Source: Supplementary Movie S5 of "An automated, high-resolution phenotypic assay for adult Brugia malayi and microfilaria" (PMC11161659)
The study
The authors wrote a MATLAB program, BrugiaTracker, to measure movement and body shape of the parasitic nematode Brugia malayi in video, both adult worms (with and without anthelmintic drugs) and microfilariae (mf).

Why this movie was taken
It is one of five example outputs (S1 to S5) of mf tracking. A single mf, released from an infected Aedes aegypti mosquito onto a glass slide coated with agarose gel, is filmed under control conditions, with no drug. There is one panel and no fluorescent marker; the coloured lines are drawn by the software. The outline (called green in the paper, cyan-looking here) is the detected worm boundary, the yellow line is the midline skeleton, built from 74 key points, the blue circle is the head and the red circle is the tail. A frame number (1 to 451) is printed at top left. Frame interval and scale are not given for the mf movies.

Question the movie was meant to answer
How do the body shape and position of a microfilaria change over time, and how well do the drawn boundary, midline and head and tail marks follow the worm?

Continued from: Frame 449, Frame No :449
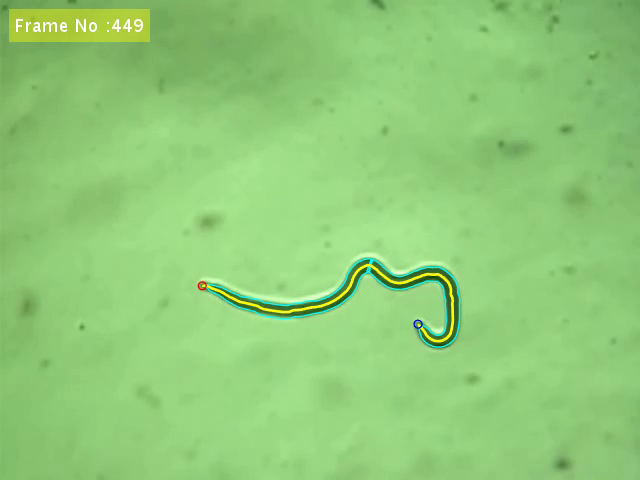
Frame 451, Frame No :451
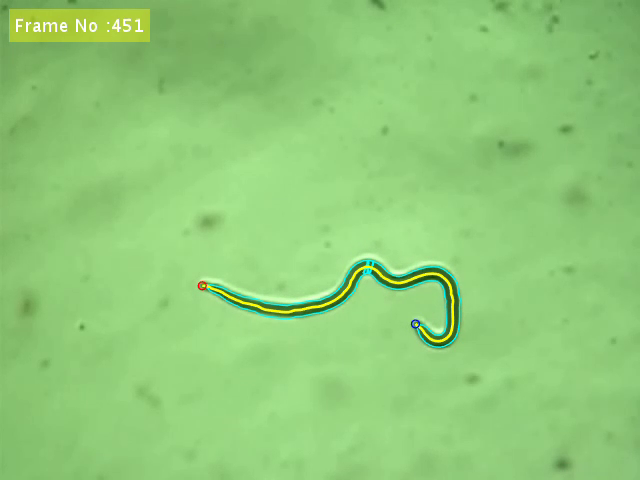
The microfilaria barely changes over these last two frames. Its head tip shifts steadily tailward by about a fifth of a body width, nearly along the line it already pointed, so the inward curl noted before frame 449 is not visibly tightening. The bottom of the hook and the tail tip stay put. The mid-body crest may sink very slightly, as it did earlier, so released body length could be feeding the head forward, but the tip opening a little would look much the same.

The front stays bent toward one side and the rear stays smoothly curved, so muscle tone probably holds this posture between head curl cycles. With no measurable slip of the tail, the recording ends on reshaping in place, not travel. The midline and end marks still fit, but the boundary now cuts across the crest twice, a software error.

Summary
The microfilaria bends by shortening longitudinal muscle on alternating sides against a pressurised core and elastic cuticle, probably through a cholinergic and GABAergic circuit like that of other nematodes. It begins with bends along the whole body and a hooked tail (frame 1). From about frame 16, head-to-tail waves withdraw the tail about four body widths along its track by about frame 71 while the front turns into a C, the only clear forward slip. By frame 98 the tail hook has opened and progress has largely stopped. For the rest of the movie the front stays bent toward one side while the head repeatedly curls and uncurls, sometimes flexing outward (frames 150, 257). Meanwhile the bends slide back and forth along the body. They drift headward as short, sharp folds form (about frames 114–122, 194–222, 260–323 with a pause near 280, and 368–388) and tailward as the folds clear. A last flicker near frame 425 fades, and the rear is one smooth curve by frame 449. The larva stays active but mostly reshapes in place.

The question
The movie answers this partly. Shape change is clear: a serial wave (frame 1) becomes a one-sided front C with cornered, hooked or smooth variants (frames 120, 266, 356, 451). Position changes little: the body's centre ends about three body widths from its start, and nearly all of that shift comes before frame 98. Without frame interval or scale, speed and bending frequency cannot be given in real units. Tracking is good: neither end mark jumps by more than half a body width between frames, so head and tail are never swapped. It fails at the curling tip (about frames 322–339), and the boundary cuts across the mid-body crest at frames 353, 363, 411–412, 417 and intermittently from 435 to the end.

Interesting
First, the head reverses repeatedly while the C behind it persists (frames 98, 150, 257). Head muscle may have partly separate motor control, with lasting one-sided tone behind; in C. elegans, several sections of the forward circuit can generate rhythms independently (PMC5780042). I am confident of the pattern, but not the cause. Filming many larvae, with local laser ablation near the nerve ring, could test it.

Second, each short-bend episode comes with bends shifting headward, most clearly at frames 202–213 and 260–276, while the tail stays nearly fixed. Folding may be a weak reversal in which the front is pulled back into a rear that does not move, or buckling as both sides contract. The tracked midline is about 3% shorter at frame 213 than at 184, which fits contraction on both sides, but it is also short near frame 45 without folds, so error at the hooked tips may contribute. I am fairly sure of the pattern and unsure why. Calcium imaging, if feasible, would be more direct.

Third, the longest headward drift (frames 260–323) involves the whole body: a bend appears near the tail and the front bends run out at the head, although the tail extends by less than one body width. In C. elegans, separate oscillators drive backward crawling (PMC5780044). Of two other undrugged larvae from this study, one switches wave direction repeatedly and the other runs bends toward its marked head for much of its recording while travelling tail-first, so reversal is probably normal behaviour if the end marks are right. My confidence in a true reversal here is moderate. Touch at the head or tail could test it.

